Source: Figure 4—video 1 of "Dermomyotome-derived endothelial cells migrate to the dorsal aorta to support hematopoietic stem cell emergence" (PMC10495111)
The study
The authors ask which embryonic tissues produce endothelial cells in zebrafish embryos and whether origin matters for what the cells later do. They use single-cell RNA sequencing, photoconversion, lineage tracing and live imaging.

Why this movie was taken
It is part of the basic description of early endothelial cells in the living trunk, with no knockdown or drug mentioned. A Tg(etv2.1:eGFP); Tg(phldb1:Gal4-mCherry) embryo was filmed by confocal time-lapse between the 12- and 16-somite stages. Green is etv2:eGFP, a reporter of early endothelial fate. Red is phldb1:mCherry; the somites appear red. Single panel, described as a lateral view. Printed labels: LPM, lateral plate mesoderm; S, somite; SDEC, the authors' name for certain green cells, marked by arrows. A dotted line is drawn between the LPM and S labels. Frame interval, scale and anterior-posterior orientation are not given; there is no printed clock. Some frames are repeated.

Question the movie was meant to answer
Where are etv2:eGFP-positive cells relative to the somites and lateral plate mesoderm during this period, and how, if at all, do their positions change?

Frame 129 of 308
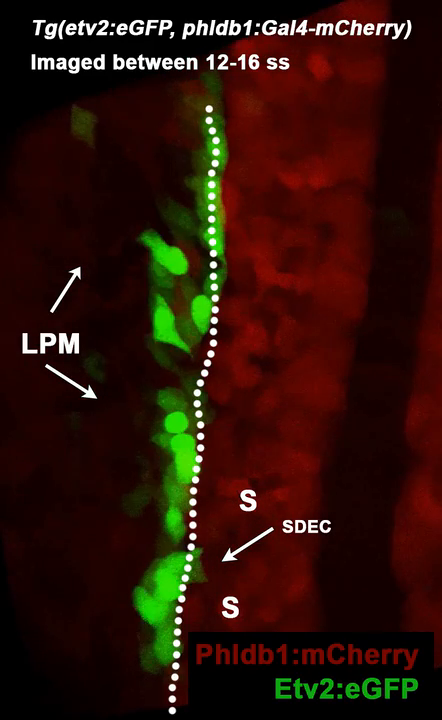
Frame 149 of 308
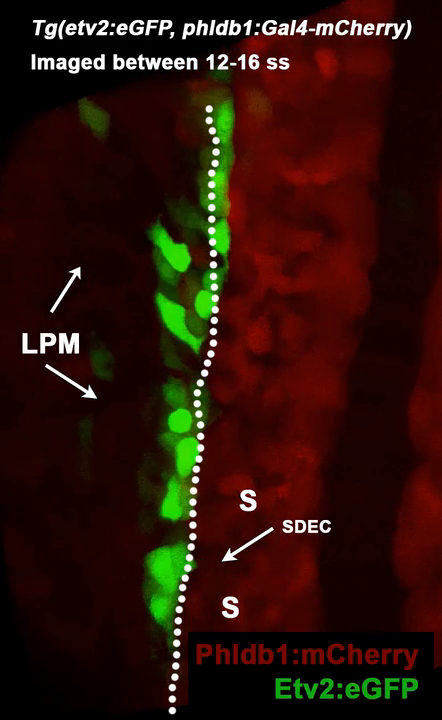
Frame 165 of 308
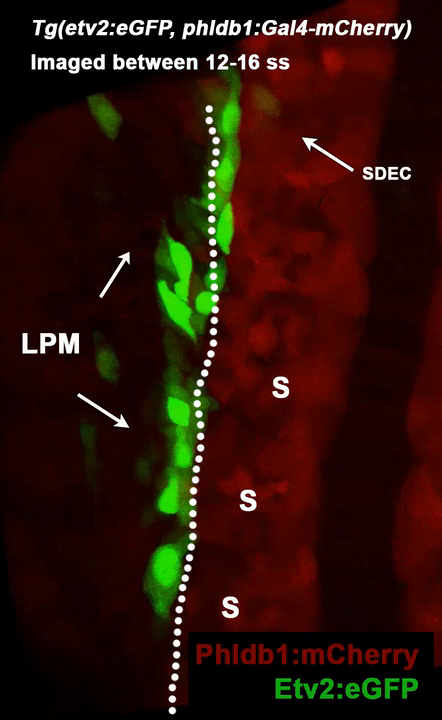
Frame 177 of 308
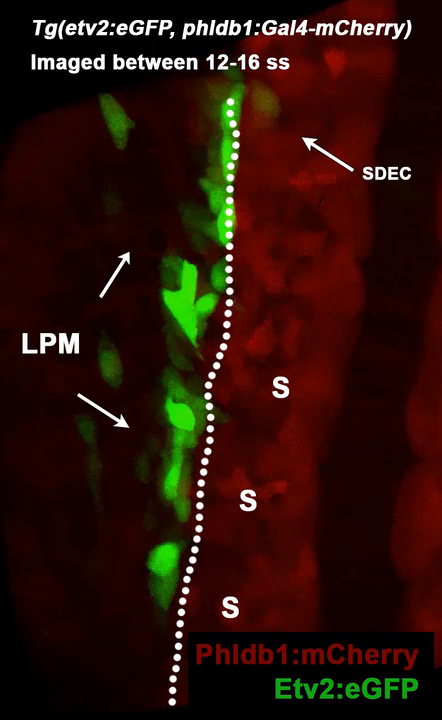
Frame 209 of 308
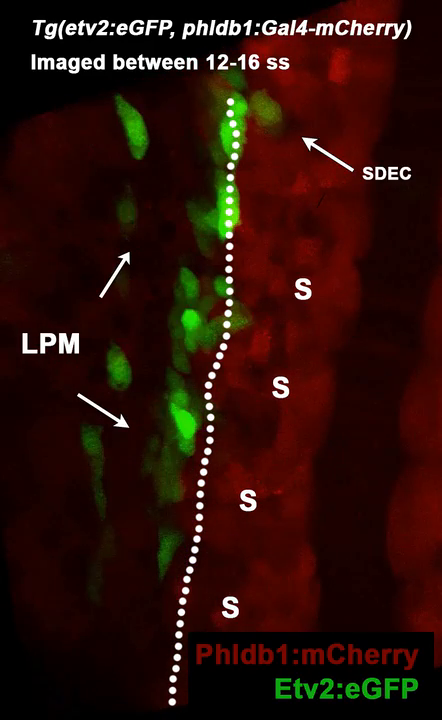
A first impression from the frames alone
Late somite-side eGFP signals appear about one somite length apart. Frames: the second SDEC (from about 128), the double-signal body below it (from about 226), the lower wedge (about 200-243) and the very faint patch beside the last bright column cell (about 278-295) lie along the axis at intervals close, by eye, to the spacing of the S labels. Each sits at a roughly similar offset from a label. They do not appear in axial order. Inference: a repeated position within each somite may permit local etv2 activation, or somite borders may be favoured sites for column cells to probe. The first SDEC fits the offset less well, the labels may not mark somite centres, and some signals may be protrusions.

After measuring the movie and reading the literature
Green endothelial signals recur about once per somite
In one zebrafish embryo, four late endothelial-reporter signals on the somite side end up about one somite length apart, but two other signals do not fit, one of the four drifts into place, and the paper already reports one to two such cells per somite.

Two things cannot be tested here: whether each green signal is a somite cell or part of a lateral plate cell, and where the lateral grooves lie in the main movie. The claim kept is therefore only about spacing.

Early zebrafish endothelial cells mostly come from the lateral plate; the source paper argues that a few arise in somites. At their best frames, 4 of 4 late somite-side signals chosen by the first reader lie about one somite apart: about 112, 221, 317 and 426 px, with gaps of 96-109 px against label gaps of 98-113 px. They are real signals; even the faint patch is 12-25 units over a background of about 4.

Counting all signals gives 4 of 6. The first labelled SDEC and a weak signal near 152 are out of phase. The patch slides from about 454 to 423, about a third of a somite, so only its final position fits. With the first SDEC included, phase clustering is no longer significant (p about 0.16); with the 152 signal too it is 0.28-0.39. In the other direction, substituting the 418 projection and a mid-course patch position keeps it significant, but these choices are all post hoc. The wedge is joined to a column cell and withdraws like a protrusion, and late column cells occupy the same levels.

In the only other movie, grooves are visible. Of four somite-side groups, two lie in or along a groove, one at or just below it and one inside a somite. That is repeated placement but not a demonstrated preference. Fig. 5L shows etv2-expressing cells at successive grooves, and Fig. 4G at similar ends of two somites; these are chosen panels. In the perturbed embryos of Fig. 5-S1 such cells spread widely, which does not test the normal case.

The best explanation is ordinary: one or two cells per somite, which the paper states, plus lateral plate stragglers and protrusions with the same period (about 0.5). Column protrusions alone or chance selection remain serious rivals (about 0.2 each). A repeated etv2 activation site is inference only.

The nearest opened paper is the source itself. Another says vascular progenitors are known to migrate between the somites. What is left as new is a rough phase estimate from one embryo and the patch's drift. Measuring axial position in the existing multi-embryo etv2/meox1 stacks would settle whether precursors favour the groove end of a somite.

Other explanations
1. Column-driven pattern alone (protrusions and stragglers of a segmentally grouped lateral plate column), 0.2. For: wedge and 418 projection are joined to the column; column peaks share levels. Against: second SDEC appears as a separate yellow body on the somite side; patch is separate in projection.
2. Chance plus choice of signals and frames, 0.2. For: adding the first SDEC, the 152 signal or the patch's first position removes significance; video 2 is 3 of 4 at best. Against: the late four are very even; substituting the 418 and 440 positions still gives R 0.93; Fig. 5L.
3. A repeated etv2 activation site, or a groove favoured by precursors, within each somite, about 0.1 as a distinct rule in this movie. For: Figs 4G, 5L. Against: patch drift, off-phase SDEC, video-2 cell inside a somite; where etv2 starts was not tested.
4. Noise, red bleed-through or redrawn line, under 0.05 for the signals themselves: fixed line used and the patch is well above background.

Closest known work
Nearest opened: PMC10495111 (source). Same: cells, stage, reporter, 1-2 per somite, pictures of etv2+ cells at grooves. New here: only a rough axial-phase estimate from one embryo and the patch's drift. PMC7271194 (opened, passages): vascular progenitors are said to be known to migrate between the somites, and some etv2+ cells go into somites as muscle; no spacing. PMC8863375 (opened, passages): somite morphogenesis permits midline angioblast migration; no segmental SDEC spacing in passages read. Nguyen et al. 2014 and Zhao et al. 2022 are known only as cited in the source; not opened. Zebrafish anterior-border somite cells: memory only, not retrieved.

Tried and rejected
Line crossing as a measure: line is redrawn. Registration and flow tracks: qualitative only, labels contaminate them. Lateral groove tilt in the main red channel: not resolved. First patch tracker locked onto pixels at 489; replaced by a local window, whose frames 200-224 instead catch the column projection at 415-419, so early patch positions come from the images and strip peaks. Small p-values for the four chosen signals: not taken at face value, being post hoc. Fixed position of the patch: rejected. Groove preference as an established result: narrowed, because video 2 gives only 2-3 of 4.

